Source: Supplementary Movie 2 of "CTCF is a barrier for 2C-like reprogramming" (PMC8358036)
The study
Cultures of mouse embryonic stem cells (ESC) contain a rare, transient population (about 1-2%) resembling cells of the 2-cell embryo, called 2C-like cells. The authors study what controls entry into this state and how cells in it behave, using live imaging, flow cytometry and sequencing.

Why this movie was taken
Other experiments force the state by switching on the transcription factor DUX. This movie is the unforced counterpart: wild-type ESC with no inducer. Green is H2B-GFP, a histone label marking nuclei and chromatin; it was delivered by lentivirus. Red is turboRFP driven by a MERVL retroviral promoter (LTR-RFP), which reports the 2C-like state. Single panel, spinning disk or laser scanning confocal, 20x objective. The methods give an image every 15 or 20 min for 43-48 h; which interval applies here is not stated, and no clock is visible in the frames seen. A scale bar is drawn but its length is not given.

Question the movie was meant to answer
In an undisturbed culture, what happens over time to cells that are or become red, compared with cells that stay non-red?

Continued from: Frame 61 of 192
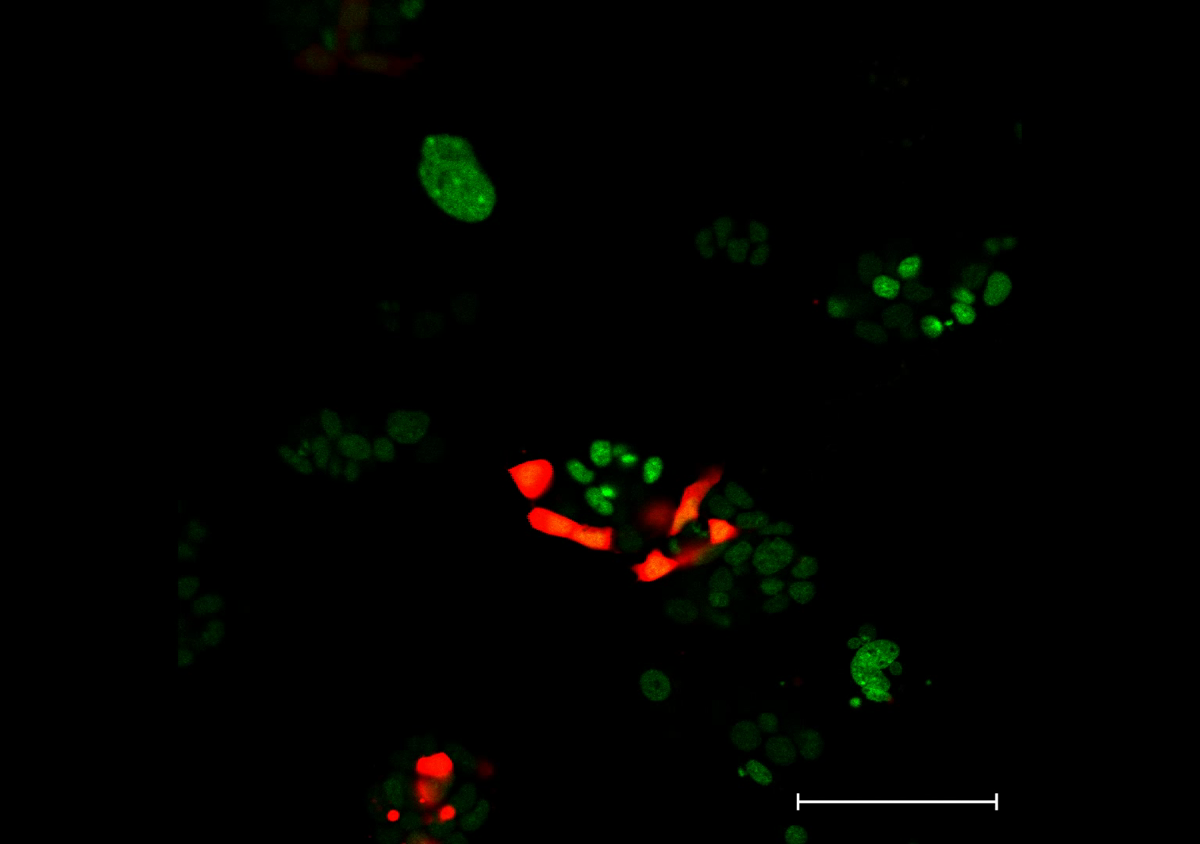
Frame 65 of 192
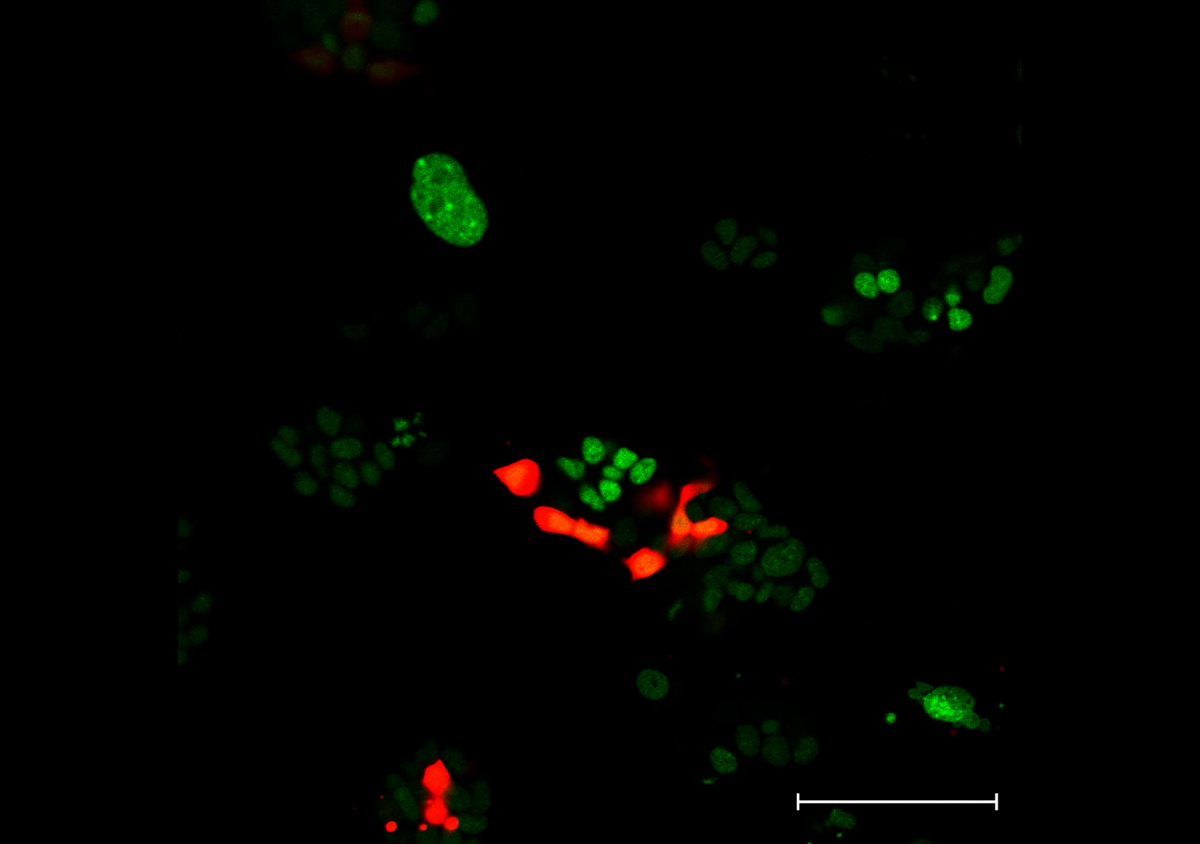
Negative ESC again account for the clear mitoses, while the central 2C-like cells stay bright, spread and apparently in interphase. In the H2B-bright cluster, the compact chromatin masses swell into smooth nuclei within one to two frames, so those daughters are re-entering interphase. A dim negative nucleus below the central positive cells becomes a narrow metaphase-like plate in the last frame.

An unusually large nucleus in the left colony first shows coarse chromatin threads inside an intact outline, then breaks into scattered clumps one frame later. That order points to prophase followed by prometaphase, as in the earlier clumped cell that went on to divide, and makes apoptosis unlikely. Its size could mean late G2 or polyploidy.

Two central positive cells extend toward each other and meet around a negative nucleus, probably by crawling and renewed adhesion. The lower colony's rounded positive bodies persist, supporting slow clearance of debris.

The H2B-bright, multilobed negative cell moves away from the colonies with its small satellite bodies, probably micronuclei, suggesting an abnormal but living cell.

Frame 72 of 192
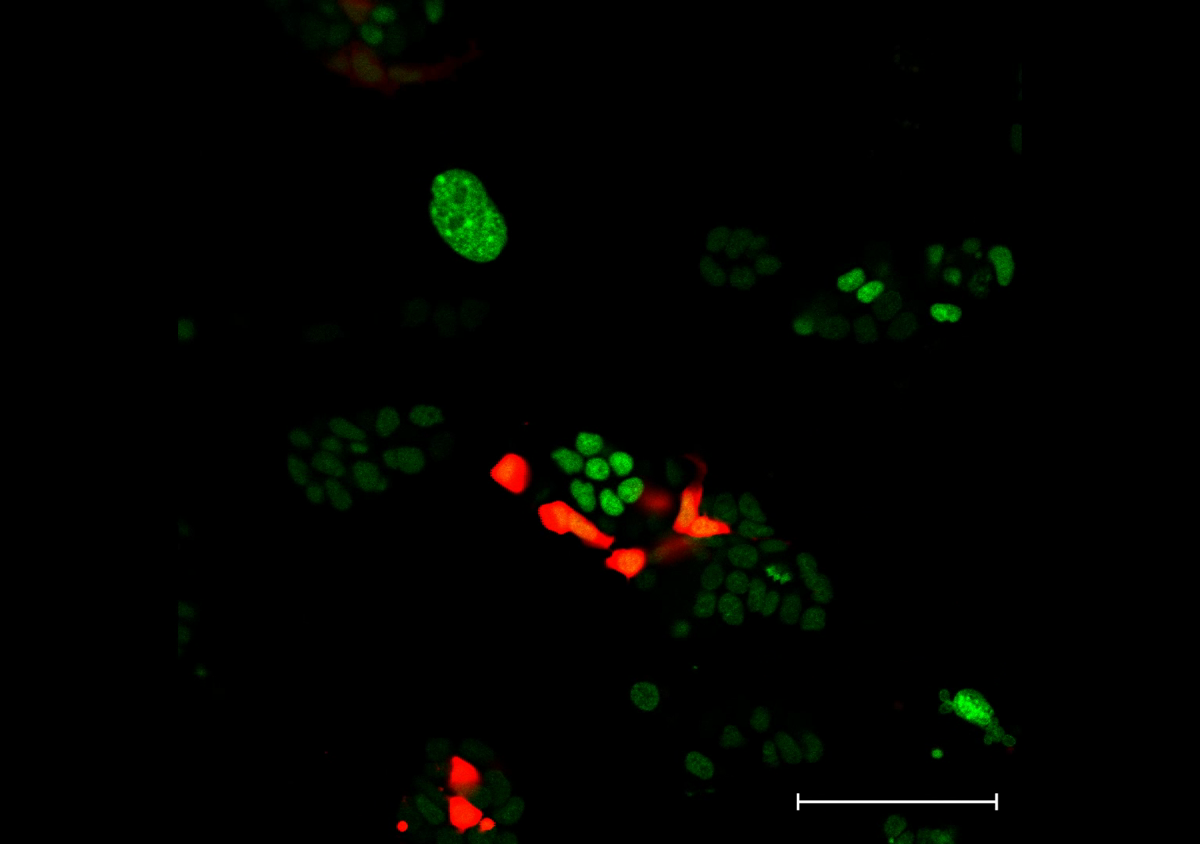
Negative ESC keep dividing, while the strongly positive 2C-like cells survive without visible mitosis. In the left colony, the scattered chromatin aligns into a plate, then separates into two masses in successive frames and rebuilds two rounded nuclei, completing an ordinary bipolar division. The large nucleus in the colony adjoining the central positive cells now breaks into clumps and begins to align too, so the size of both may reflect late G2 more than polyploidy, though DNA content is not measured.

The central positive cells keep intact interphase nuclei and strong LTR-RFP while remodelling their outlines. Their last clear mitoses were about 8-11 h ago, too recent to call arrest given usual ESC cycle lengths. The H2B-bright negative cluster does not divide either, holding at about seven nuclei.

In the lower colony, two linked positive cells pull apart without new fragmentation. Upper-colony positive cells extend a long process, probably by actin-driven spreading.

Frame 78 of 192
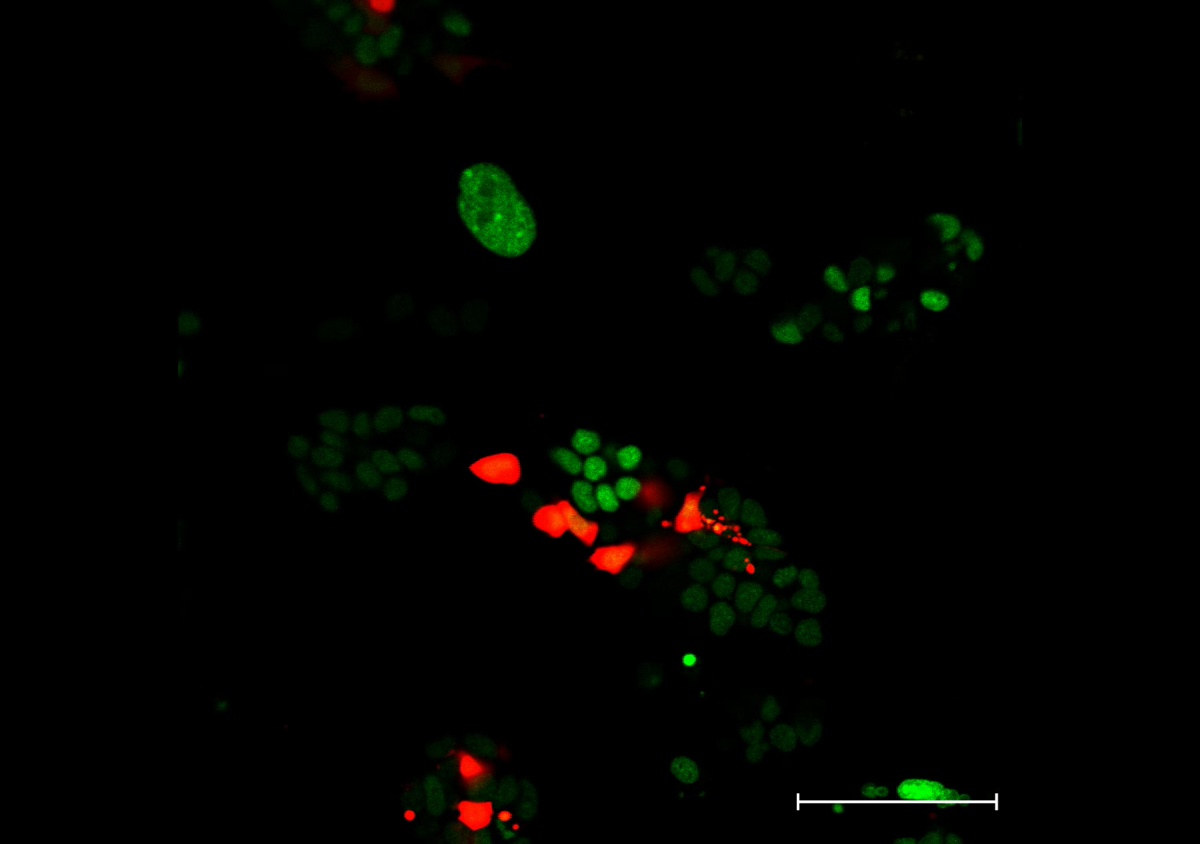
A 2C-like cell in the central group now dies, so death is no longer confined to the positive cells of the lower colony. It lies against the adjoining negative colony. Its nucleus is still smooth and oval about two frames before breakup, then its H2B-labelled chromatin turns lumpy and within one more frame lies in dense pieces as the cell sheds reporter-filled beads among negative neighbours. Condensation that passes straight into fragments, with no plate and no rounding of the cell, fits apoptotic nuclear breakdown better than a failed mitosis. Its partner, probably a relative, keeps a cell body although its upper process thins to beads; the other central positive cells remain bright and intact. Shared history therefore does not synchronise death.

Among negative cells, the clumped chromatin in the adjoining colony forms a plate one frame later and then leaves it, probably completing mitosis, though I cannot assign both daughters. The H2B-bright cluster stays at seven interphase nuclei. Negative cells may die too: a compact H2B-bright sphere appears near the isolated lower cell and persists, suggesting pyknosis, although its origin is uncertain. Condensed, curved chromatin beside the lower positive cells in the last frame is probably a negative cell entering mitosis.

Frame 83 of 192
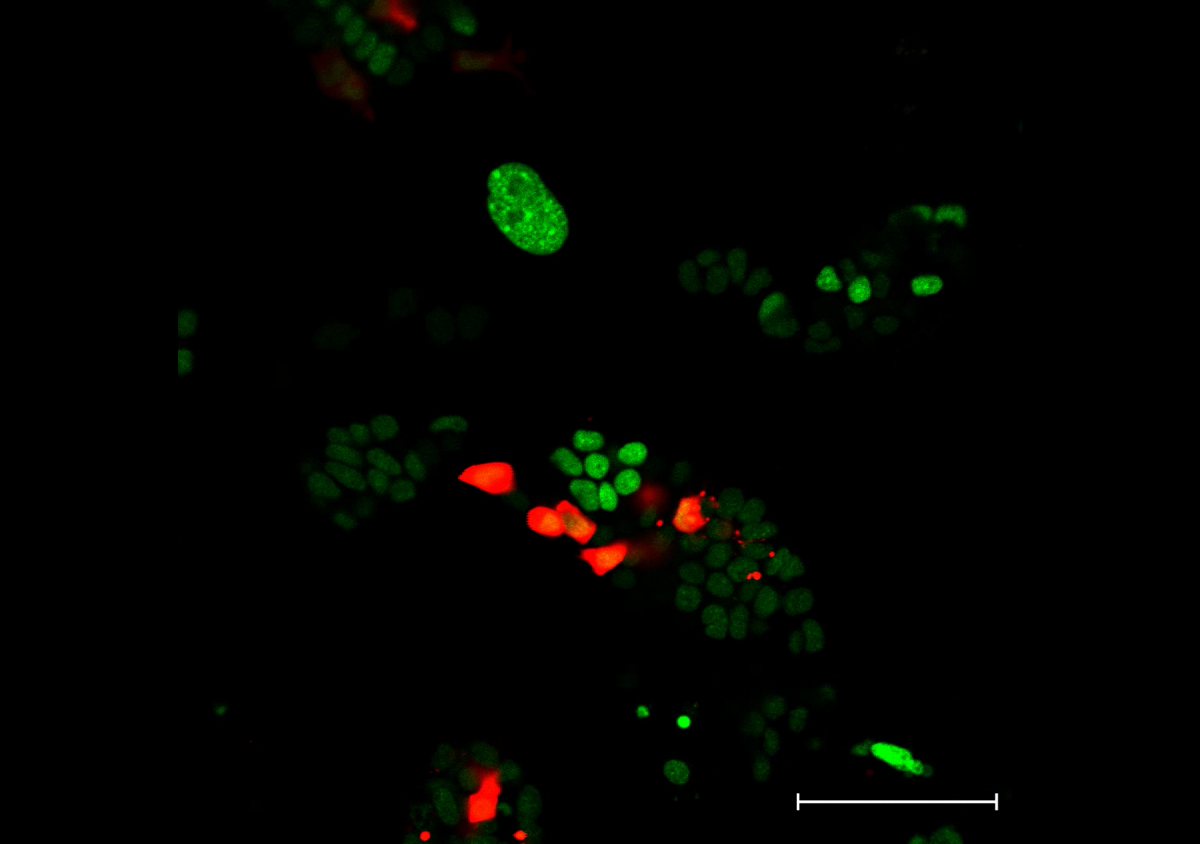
Negative ESC keep dividing quickly, while the strongly positive 2C-like cells remain in interphase. Three negative cells go through mitosis almost together, in the right-hand colony, the colony adjoining the central positives and the small colony below it. In the right-hand one, chromatin condenses into a narrow clump, and a pair of dim, rounded nuclei lies there two to three frames (30-60 min) later. Negative cells touching the lower positive cells divide as well: one goes from interphase to a plate, two masses and two rounded nuclei within four frames, so having 2C-like neighbours does not stop negative cells from cycling. The H2B-bright cluster still holds seven nuclei.

The partner of the dead 2C-like cell survives so far: it retracts its ragged edges into a rounder body with strong LTR-RFP. The beads beside it become fewer and more dispersed among negative cells, through drift, loss of focus or perhaps engulfment by neighbours. In the lower colony, the two separated positive cells stretch and rejoin, so their contacts remain reversible.

The dimmer upper-colony positive cells spread and extend branched processes, probably by actin-driven protrusion. The pyknotic sphere shifts position abruptly yet stays compact, supporting a detached dead cell.

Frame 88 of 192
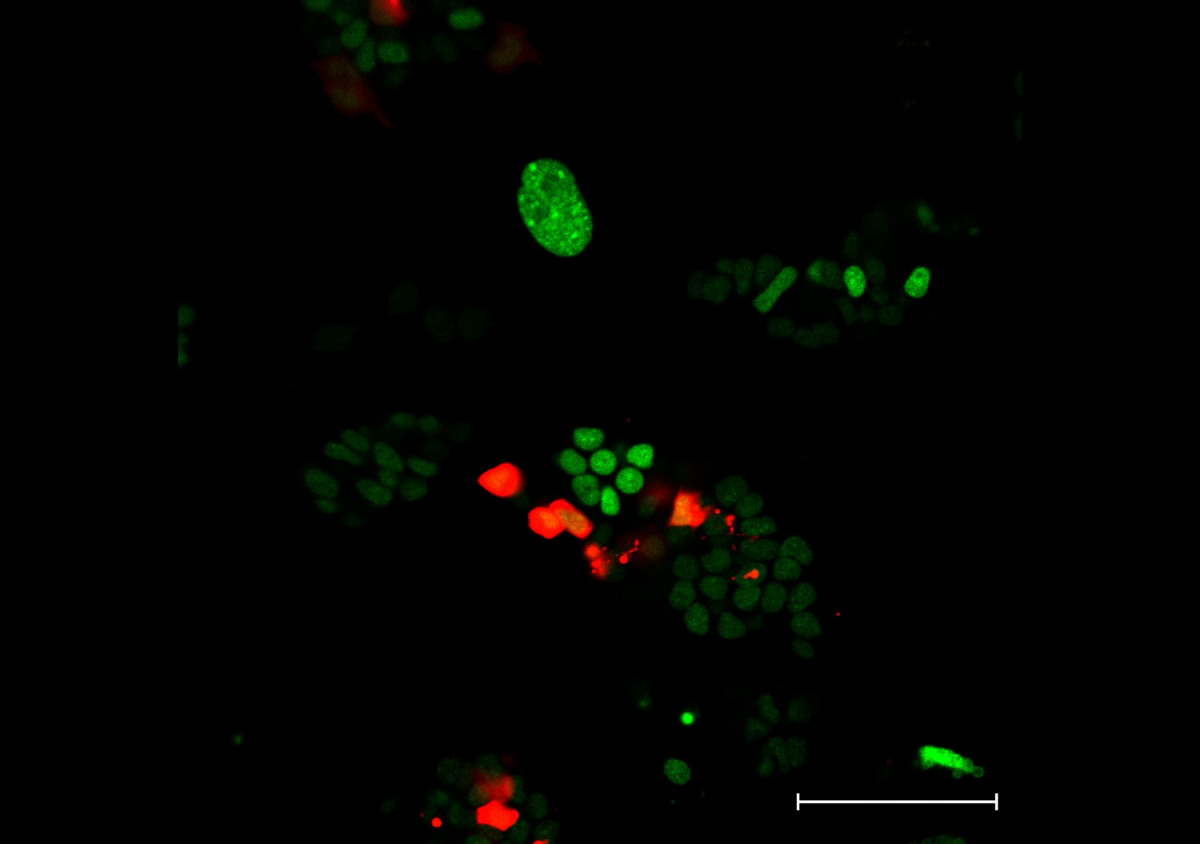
A second 2C-like cell of the central group now dies, so deaths are accumulating among the descendants of cells that divided earlier. The cell below the touching pair stays whole, with only modest outline changes, then breaks into a ragged mass and a trail of LTR-RFP-filled beads within one frame (15-20 min). This fits apoptotic blebbing, with caspase-driven actomyosin contraction as the probable cause. No mitotic rounding precedes it, and the group's last clear mitoses lie roughly 12-16 h back, again arguing against death in mitosis. LTR-RFP stays strong until breakup, so this cell is lost without visible reversion.

The partner of the earlier dead cell remains intact and spreads anew, as do the touching pair and the outer positive cell. Nearby beads persist, indicating slow clearance.

Negative ESC mostly stay in interphase, and the H2B-bright cluster keeps seven nuclei. One right-hand nucleus gradually lengthens into a dumbbell without condensing, probably squeezed between neighbours, though two overlapping nuclei are possible.

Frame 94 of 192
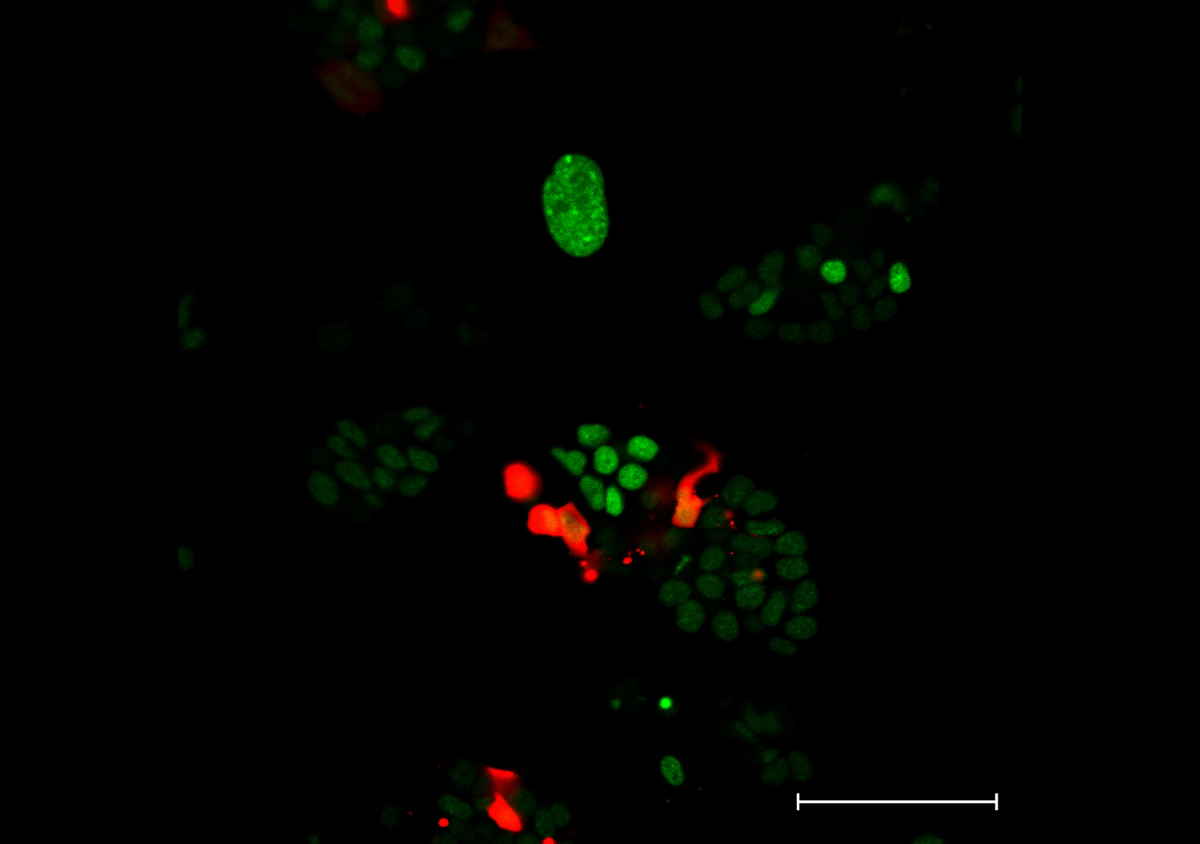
The surviving central 2C-like cells keep crawling and remodelling, with no new death. The partner of the earlier dead cell holds a blunt body, then within two to three frames (30-60 min) sends a long, curved process along the gap between two negative colonies while its nucleus stays behind. This is probably actin-driven protrusion. One of the touching pair extends toward the newly dead cell's remains, which shrink to a few round beads; whether it engulfs any is unclear. The outermost positive cell rounds up with LTR-RFP still strong, but saturation hides whether its chromatin condenses, so mitotic entry remains a guess.

The dumbbell-shaped negative nucleus narrows, empties one lobe and shortens into a single compact nucleus without condensing. That supports squeezing between neighbours and weakens the overlap explanation. The H2B-bright cluster still holds seven nuclei, the leftmost now notched. A negative cell near the colony edge forms a narrow, plate-like chromatin bar in the last frame, probably metaphase, so negative cycling continues.

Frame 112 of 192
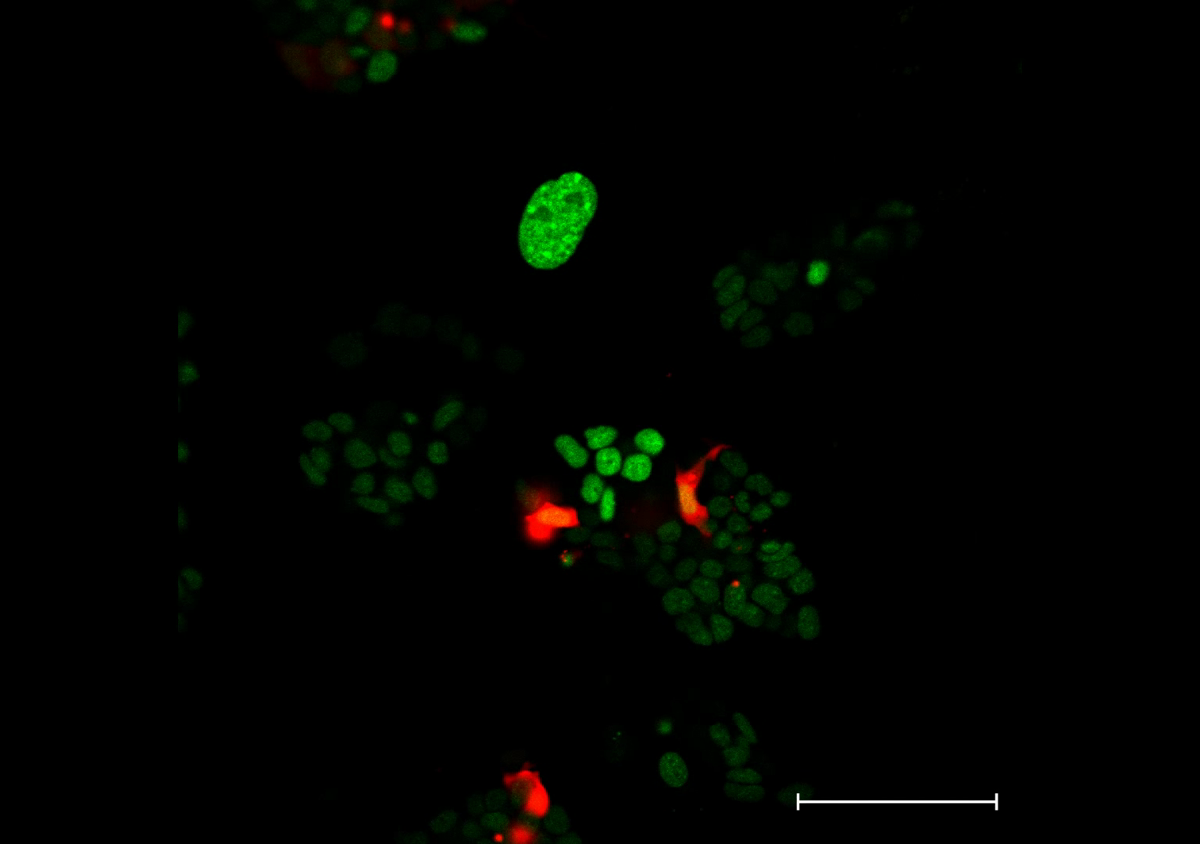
Negative ESC go through a burst of division over these 4.5-6 h while the traceable central 2C-like cells do not clearly divide, so slower positive cycling becomes more plausible. In the colony beside them, several cells form plate-like mitotic chromatin late in the interval, then many small nuclei appear. The left colony also passes through condensed, paired chromatin. Yet the H2B-bright negative cluster keeps seven interphase nuclei, about 12-16 h after its last divisions, so slow cycling is not unique to positive cells.

The last clear central positive mitoses are now 18-24 h back. The process-bearing cell keeps a smooth nucleus as it stretches into a spindle shape, and its LTR-RFP, though still clear, is falling out of saturation. One member of the touching pair leaves its partner and joins the rounded outer cell, and the two become round, blurred bodies beside the sharply focused partner. Three cells have given three bodies, so no division is needed: both have probably rounded up and risen above the focal plane, perhaps loosening from the culture.

In the upper colony, a strongly positive cell gives way to small round bodies, probably apoptosis. Beads around the earlier deaths dwindle, consistent with gradual clearance.

